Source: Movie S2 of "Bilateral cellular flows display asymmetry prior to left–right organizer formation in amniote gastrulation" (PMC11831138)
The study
The authors live-image cultured chick embryos from before the primitive streak (the earliest midline structure) to about stage HH3, and measure tissue-scale cell movements by particle image velocimetry (PIV), with and without cell division.

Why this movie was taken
It is the cell-division-inhibited case (label: Aphidicolin Sample 3). The embryo was soaked in aphidicolin, a DNA polymerase inhibitor (100 µM, 15 min), then cultured on its vitelline membrane. Four synchronized panels. Top left: brightfield. Top right: Flowtrace view of epiblast cells tagged with a fluorescent (Lissamine) oligo, shown yellow-green; moving cells appear as streaks. Bottom left: PIV speed, blue low to red high, 0-2 µm/min. Bottom right: vorticity (local rotation), ±5 x 10^-3/min; red clockwise, blue counterclockwise, white zero. Arrows give local velocity. PIV signal outside the embryonic disc is treated as noise. Clock in h:min, 00:00 to 10:00; zero is the start of cell movement. PIV interval 3 min. No length scale bar or axis labels in the frames.

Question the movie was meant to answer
When cell division is blocked, how do cells move across the embryo over 10 h, and what is the pattern of flow on each side?

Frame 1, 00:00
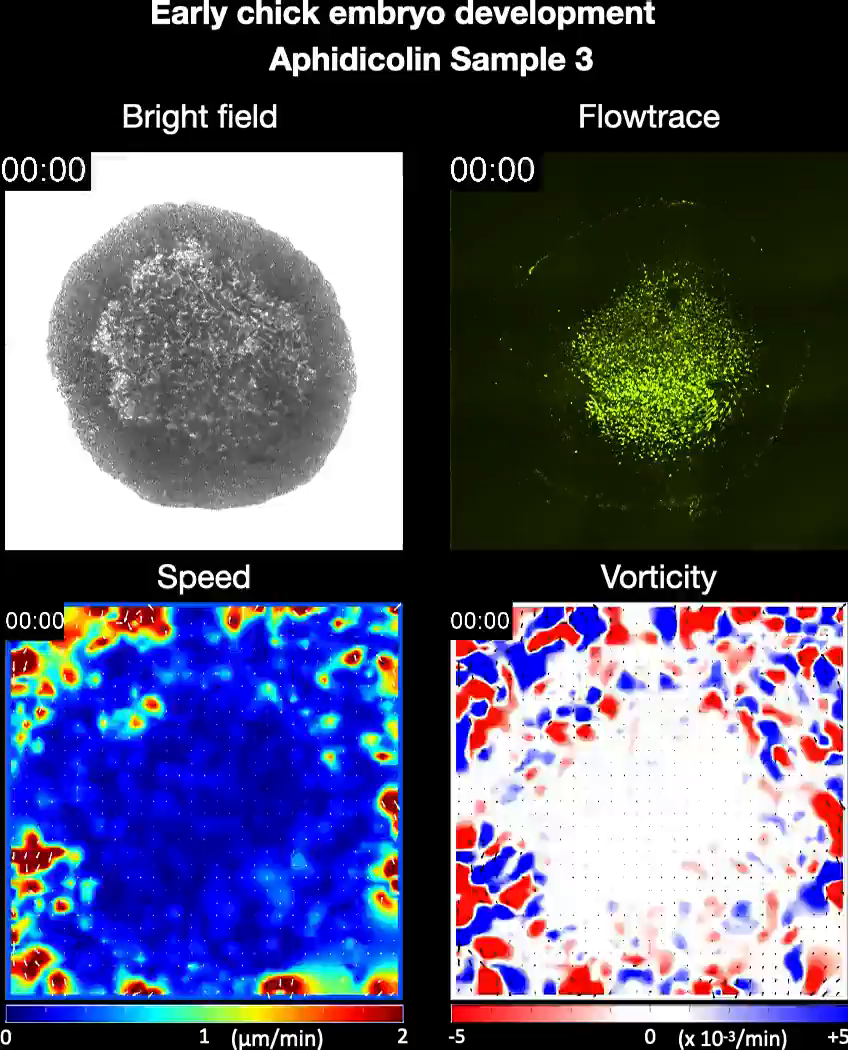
The chick blastoderm here is a disc of cells lying on its vitelline membrane. Its central epiblast, an epithelium one cell layer thick in the area pellucida, will form the embryo proper, while the surrounding yolk-rich area opaca, the darker outer ring in brightfield, attaches to the membrane and spreads. In untreated embryos, epiblast cells sweep through two mirror-image, counter-rotating vortices, the "polonaise" movements, as the streak forms at the posterior midline. Other work attributes these flows to myosin-driven contraction and directed intercalation of mesendoderm precursors, and shows that division helps neighbours rearrange, keeping the epithelium fluid. Aphidicolin stalls DNA replication and so keeps cells from reaching mitosis. The experiment therefore asks whether large-scale flow still arises without division and, if so, whether it stays paired across the midline.

At time zero the epiblast is almost at rest. Its tagged cells appear mostly as points rather than long streaks, speed is near zero across most of the disc, and vorticity there is faint, with no organized rotation on either side. The strong patches around the disc are PIV noise. No streak is evident, so the anterior-posterior axis cannot yet be assigned; the denser tagging in one half may simply reflect uneven labelling.

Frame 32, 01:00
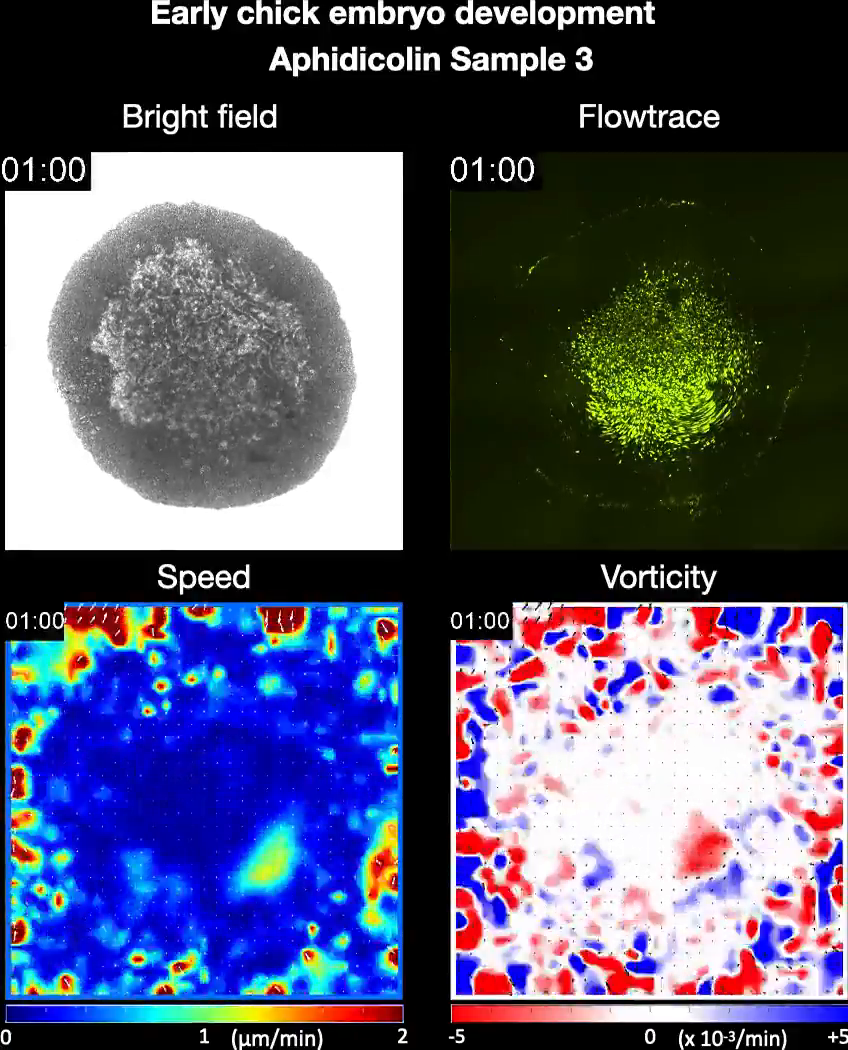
Collective movement has begun, but mainly on one side. A single patch of epiblast near the edge of the densely tagged region is faintly moving in the first minutes, then accelerates steadily to about 1.2 µm/min while most of the disc stays near rest. Its tagged cells now draw curved streaks. Clockwise rotation inside this fast band and weaker counterclockwise rotation outside it fit tissue being sheared past slower neighbours, probably sweeping along the margin toward the densely tagged end. If that end is posterior, this sense matches one half of the polonaise; no streak is visible to confirm it.

The opposite side shows only a weak speed rise and faint counterclockwise signal, so a partner vortex is at most incipient. Myosin-driven contraction along the margin probably pulls the tissue, which would not itself require division. The asymmetry could reflect delayed onset, uneven contractility, or local differences in attachment; one hour cannot separate these.

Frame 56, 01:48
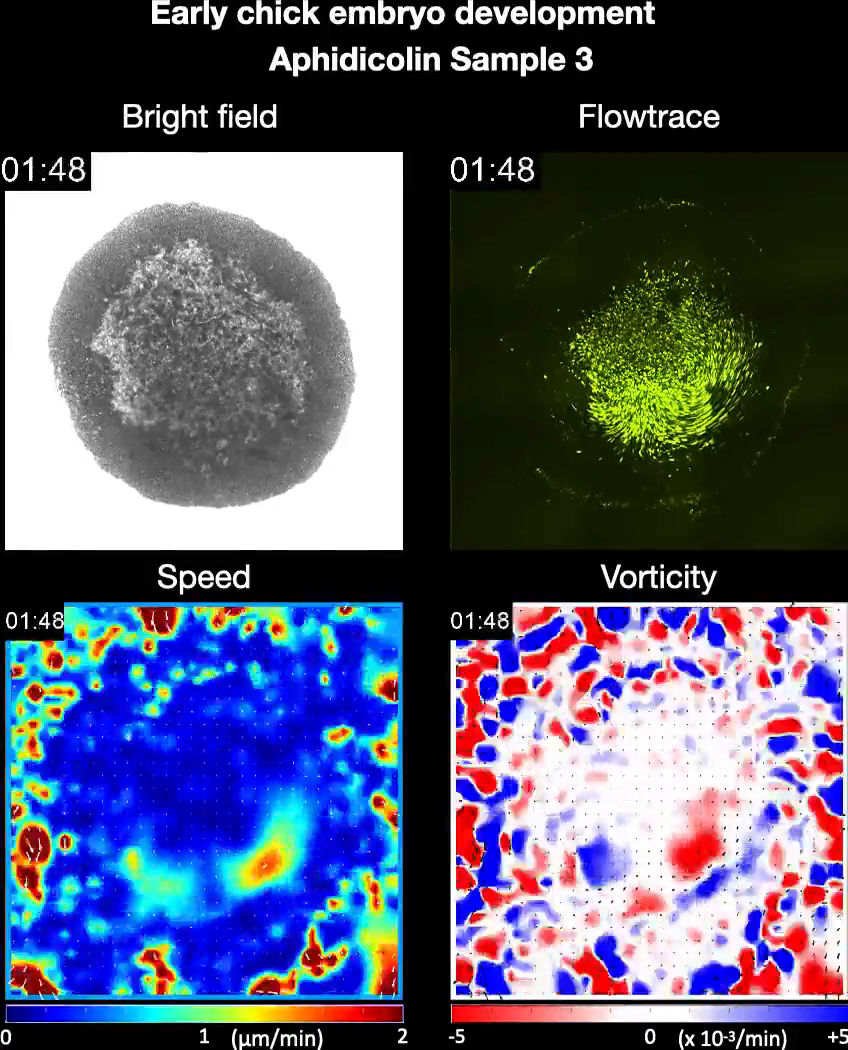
The second side of the epiblast is now joining the flow, so the tissue has a pair of opposite rotations without needing new divisions to start them, assuming the aphidicolin block is effective. The lagging flank rises to roughly 0.8-0.9 µm/min and its counterclockwise patch strengthens, facing the clockwise patch across the densely tagged end. Its tagged cells move mainly medially, toward the gap between the two patches. This makes a delayed or weaker onset more likely than a missing partner.

The leading flank remains ahead: after a brief dip it reaches about 1.5 µm/min, and its moving band lengthens backward along the margin, where tagged cells now trace longer arcs. Contraction at the margin is probably drawing in more distant tissue through cell junctions, although contraction could also be switching on progressively along it.

Where the two flanks meet, tagged cells already creep away from the densely tagged end at about 0.6 µm/min, the first sign of a shared forward stream. That supports calling this end posterior, but no streak is evident. The rest of the central epiblast is nearly at rest, so the vortices are only beginning to close.

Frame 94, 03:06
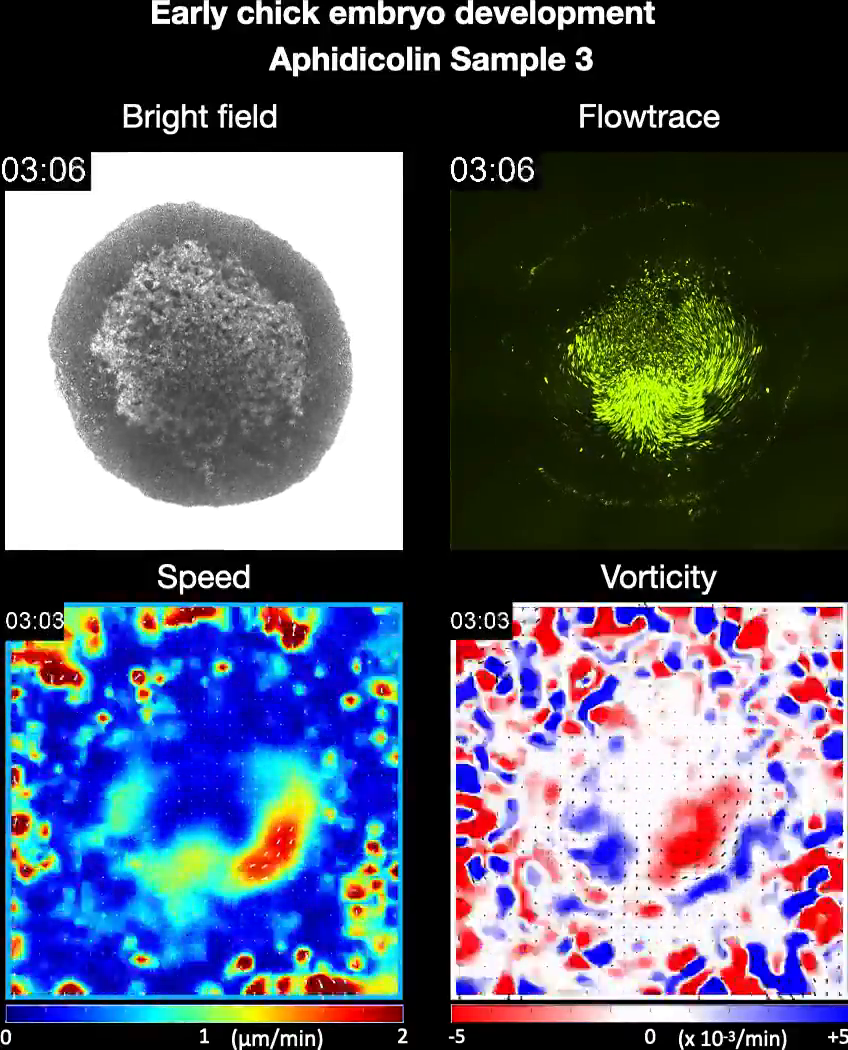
The epiblast is now recruiting marginal tissue on both flanks, and the paired flow is spreading without becoming symmetric. On the leading flank, peak speed reaches about 1.7 µm/min early in the interval and then roughly plateaus. The moving band keeps widening and lengthening away from the presumed posterior end, and clockwise rotation spreads with it. Rather than pulling harder at one spot, the tissue is probably engaging more cells, either by tension through junctions or by newly activated contraction.

The lagging flank fluctuates around 0.9-1 µm/min. Late on, a separate slow patch starts moving farther along its margin, and cells there head posteriorly, so its counterclockwise half is also extending.

Between the flanks, cells arriving from both sides turn and move forward along the presumed posterior midline, whose speed rises from about 0.7 to 1.1 µm/min. Converging streams with intercalation would produce this, rather than tissue simply being pulled across by the stronger side, but neighbour exchanges are not resolved. This return limb is still short: the epiblast ahead of it stays slow, and brightfield shows no clear streak.

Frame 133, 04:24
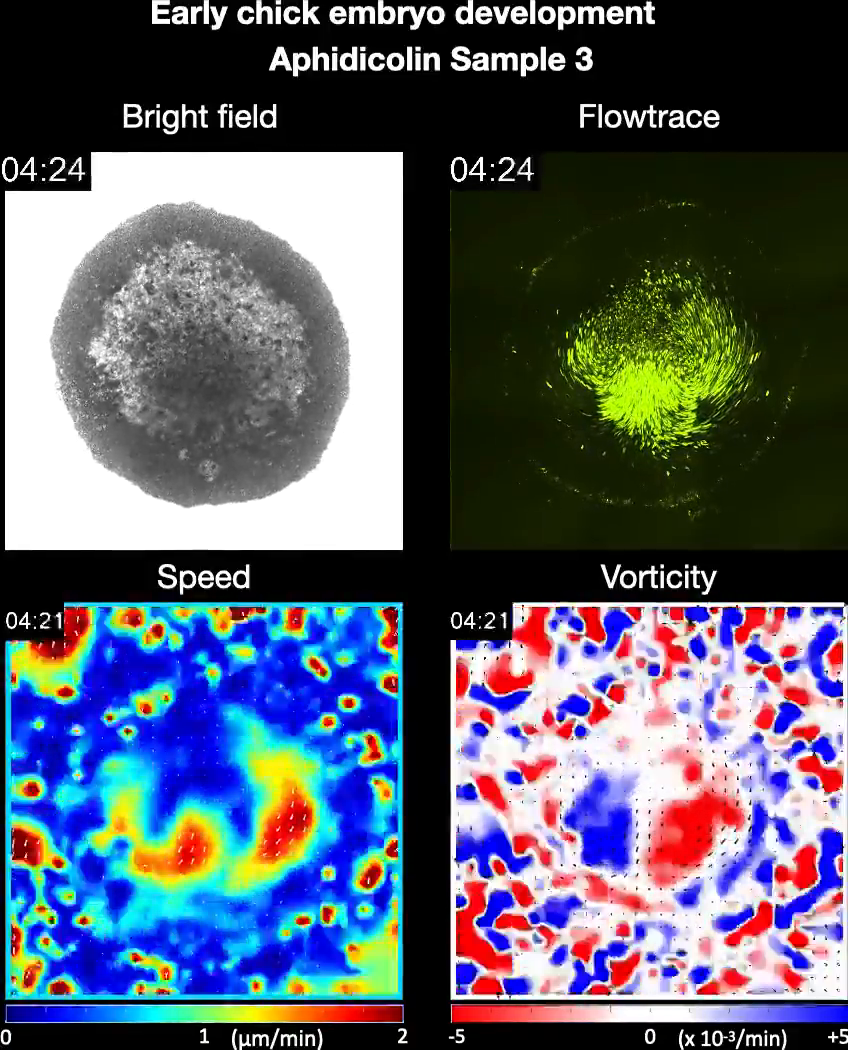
The epiblast now strengthens the return limb of its vortices into a substantial forward stream. Tissue along the presumed posterior midline accelerates from about 1.1 to 1.7-1.8 µm/min, most sharply near the end, and the stream extends inward. It runs between the counterclockwise and clockwise regions, where both rotations carry cells away from the posterior end, so it is their shared anteriorward limb, and tagged cells follow it forward.

The lagging margin rises unevenly from about 1.0 to 1.4 µm/min, while the leading margin dips, then recovers to nearly 1.9. Each rotation now has a slower core between marginal and midline streams, making paired, unequal vortices without division, if the block holds.

Brightfield darkens in the posterior-central epiblast, which probably means cells are accumulating or thickening there as streams converge. Convergence with intercalation could drive tissue forward, but individual neighbour exchanges are not resolved. There is still no distinct elongated streak.

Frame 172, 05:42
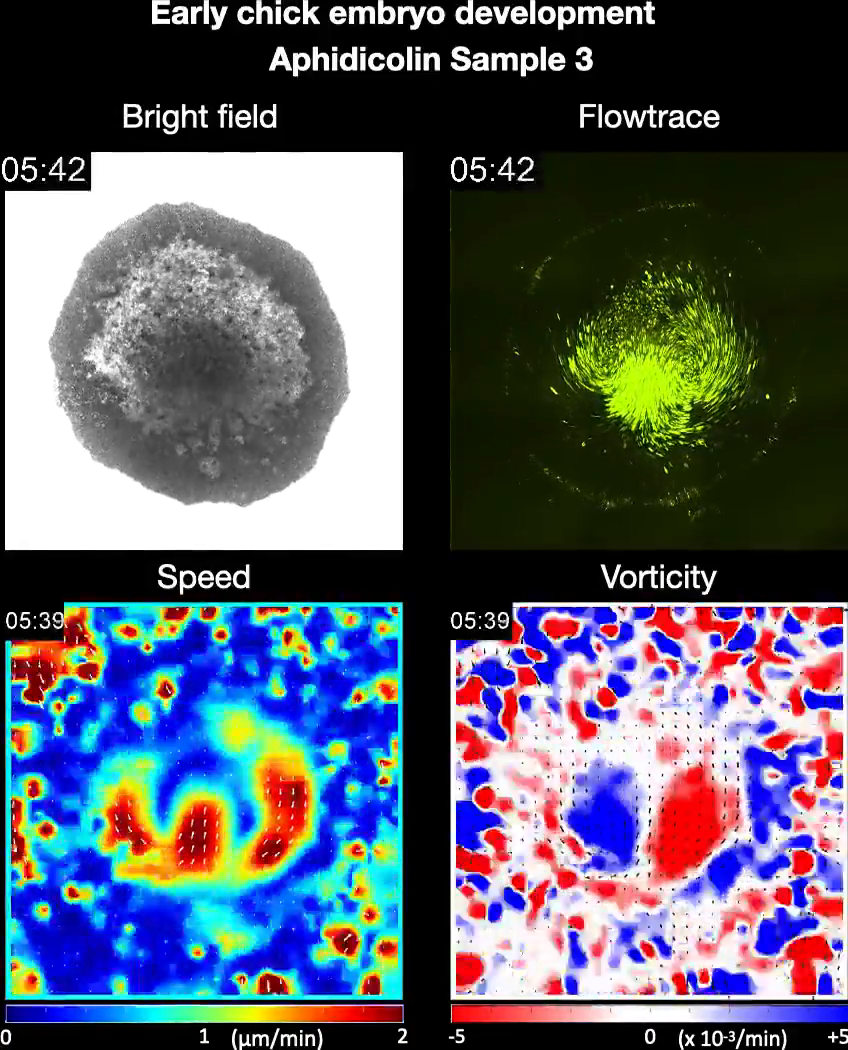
The epiblast is strengthening both vortices, and the weaker half is catching up. The midline stream dips briefly, then climbs to about 1.9-2 µm/min and lengthens anteriorly. The lagging margin stays patchy until late, when it also nears 1.8. Counterclockwise rotation is now stronger and more compact beside the still larger clockwise region, with a slow core in each, so the flow is paired but not quite mirror-symmetric.

The leading margin surges, sags to about 1.4 near 05:12, then recovers, yet the midline stays fast through the sag. The forward stream is therefore probably not just passive spillover from that margin; local convergence and intercalation may help drive it, though delayed mechanical coupling is possible.

The posterior-central epiblast darkens further into a broad, rounded patch, consistent with cells thickening or piling up where streams converge. No narrow streak is evident, so strong circulation here does not appear to require an elongated streak or, if the block holds, new divisions.

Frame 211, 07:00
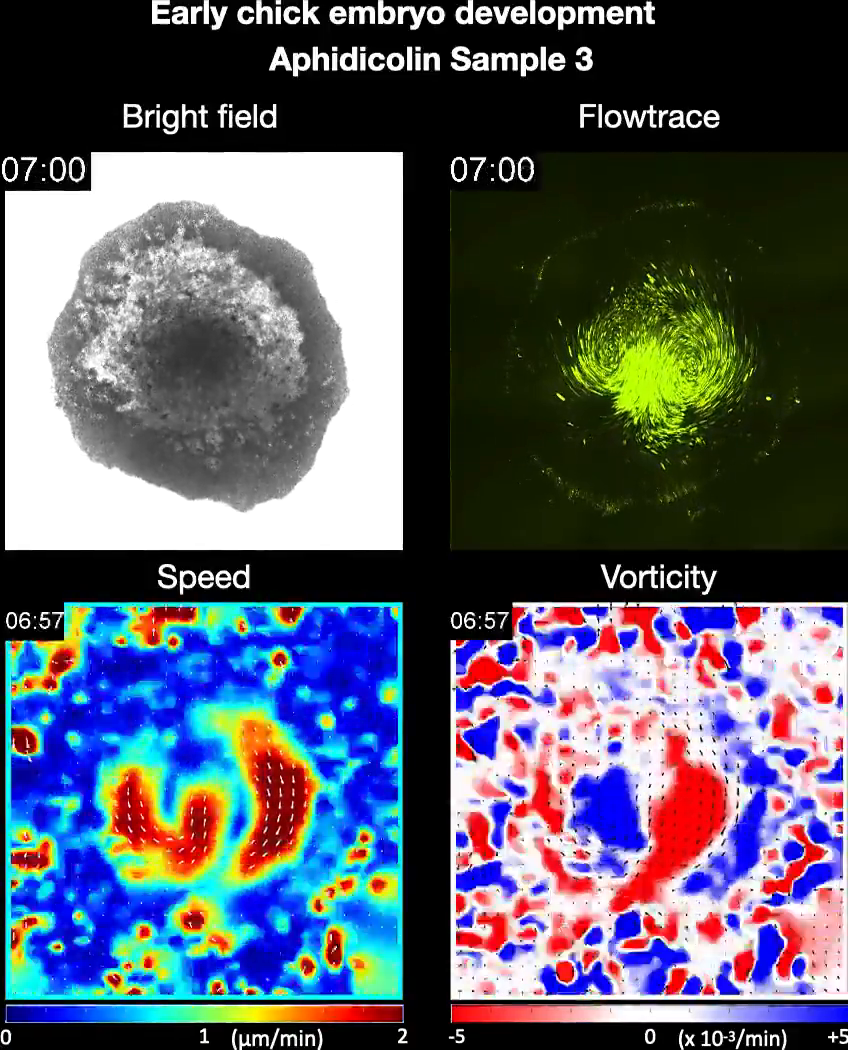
The epiblast now sustains two full rotations, but feeds its midline stream unequally. The midline stays fast, close to 2 µm/min until about 06:45. The lagging margin stays near 1.7-1.8 µm/min, then surges by 06:45 to join the midline in one fast loop near 2. Both ease slightly by 07:00. Cells on that side therefore turn forward with little slowing. The leading margin sags around 06:06, then exceeds the lagging one again at or above the 2 µm/min ceiling, yet slower tissue separates it from the midline. This gap lies inside the clockwise rotation, so it is probably the vortex core, displaced toward the midline, though cells slowing to converge or leaving the epithelial plane could also contribute. Clockwise rotation remains the larger of the two, by roughly a quarter to a third.

Tagged cells trace swirls on both sides, and the darkened central patch becomes larger, rounder and more anterior. Convergence is probably packing and carrying cells forward without drawing them into a narrow streak. Normal streak elongation may need cell supply or rearrangements that division supports, but delay is also possible.

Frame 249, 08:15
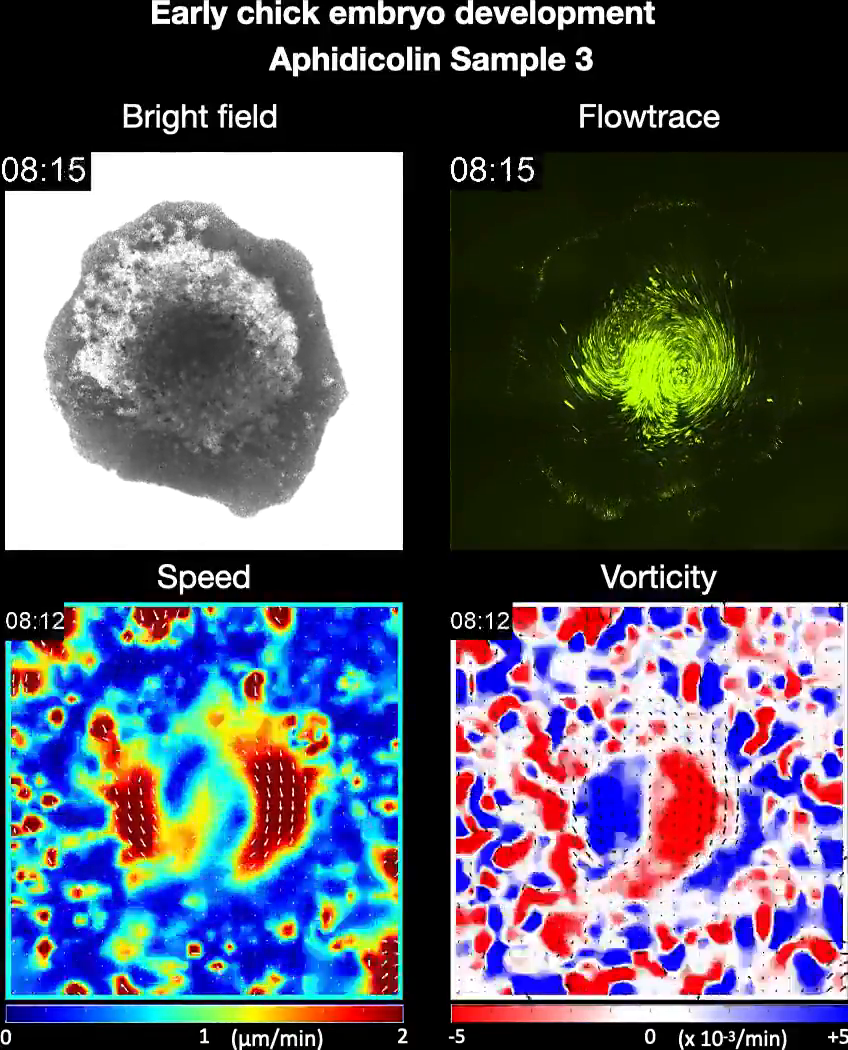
The epiblast's two vortices persist while their shared midline stream weakens. The midline starts near 1.8 µm/min, already past its peak, and falls unevenly, with partial rebounds around 07:30 and 08:00, to about 1.2-1.3. The once-lagging margin meanwhile broadens at the 2 µm/min ceiling, like its partner, so "lagging" no longer fits. The counterclockwise and clockwise regions are compact patches on either side of the midline and come closest to matching near 07:30, but the clockwise one stays larger throughout, and at 08:15 more tissue still moves at the ceiling on its flank.

Fast margins beside a slowing midline suggest that marginal contraction can continue without matching midline speed. Incoming cells may be crowding or thickening there, leaving the epithelial plane, or spreading into a broader stream; PIV may also under-read the densely tagged tissue. The slow gap on the leading side rounds up, favouring a vortex core over a site of cell loss.

Densely tagged cells shift slightly anteriorly and the central darkening enlarges and stays broad, without a narrow streak. Without division, if the block holds, circulation is maintained but elongation is not apparent.

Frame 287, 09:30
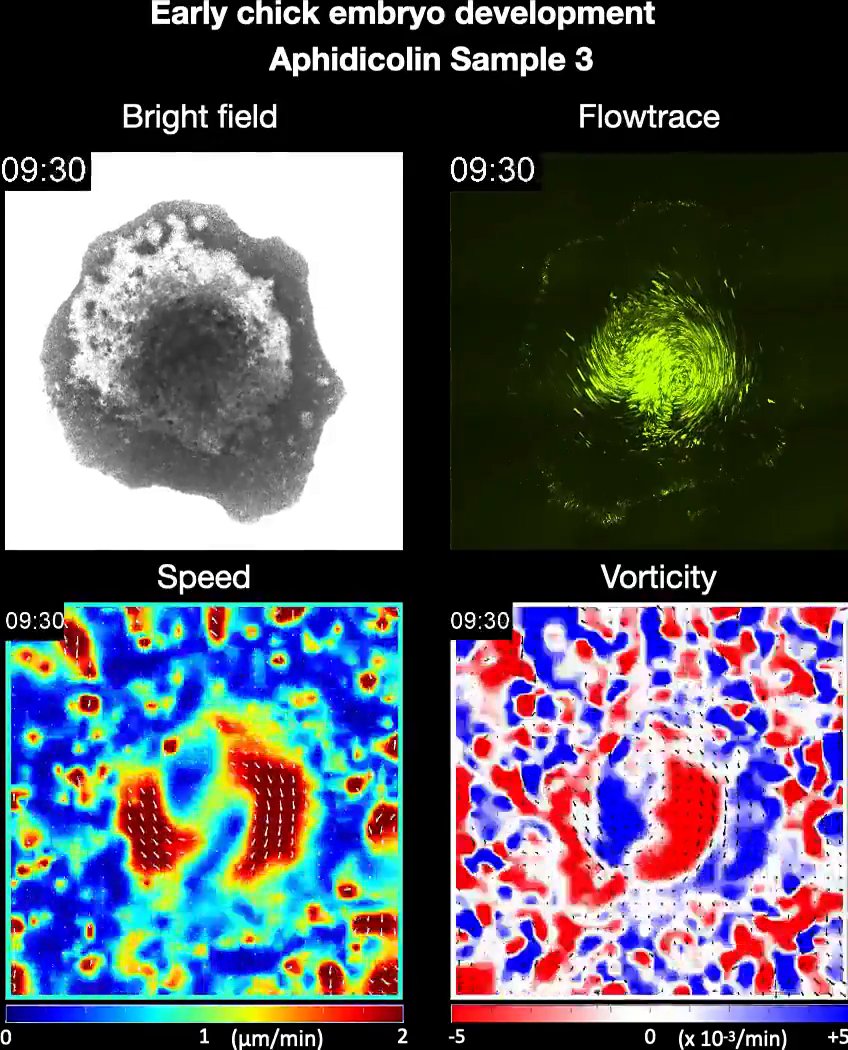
The epiblast still drives both marginal streams hard, but less of that motion returns forward along the midline. The leading margin stays at or above the 2 µm/min ceiling, as does the once-lagging margin apart from a brief drop near 09:24. The midline stream fluctuates, with brief rebounds near 08:24 and 09:00, and ends near 1. On the once-lagging side, the fast band at times broadens inward and its cells head posteriorly and medially, then slow sharply on reaching the midline.

That deceleration fits tissue converging and compacting, and the central darkening becomes a broader, better-defined rounded mass that no longer advances anteriorly. Thickening or cells leaving the epithelial plane could absorb the inflow; neither is resolved. The brighter anterior crescent may be tissue thinning as cells are drawn away, though yolk clearance could look similar.

The counterclockwise region shrinks unevenly beside a still-large clockwise crescent, so the two halves grow less equal again. Paired circulation persists late, but no narrow streak appears. If the block holds, division is not needed to sustain the flow, but may help turn convergence into elongation.

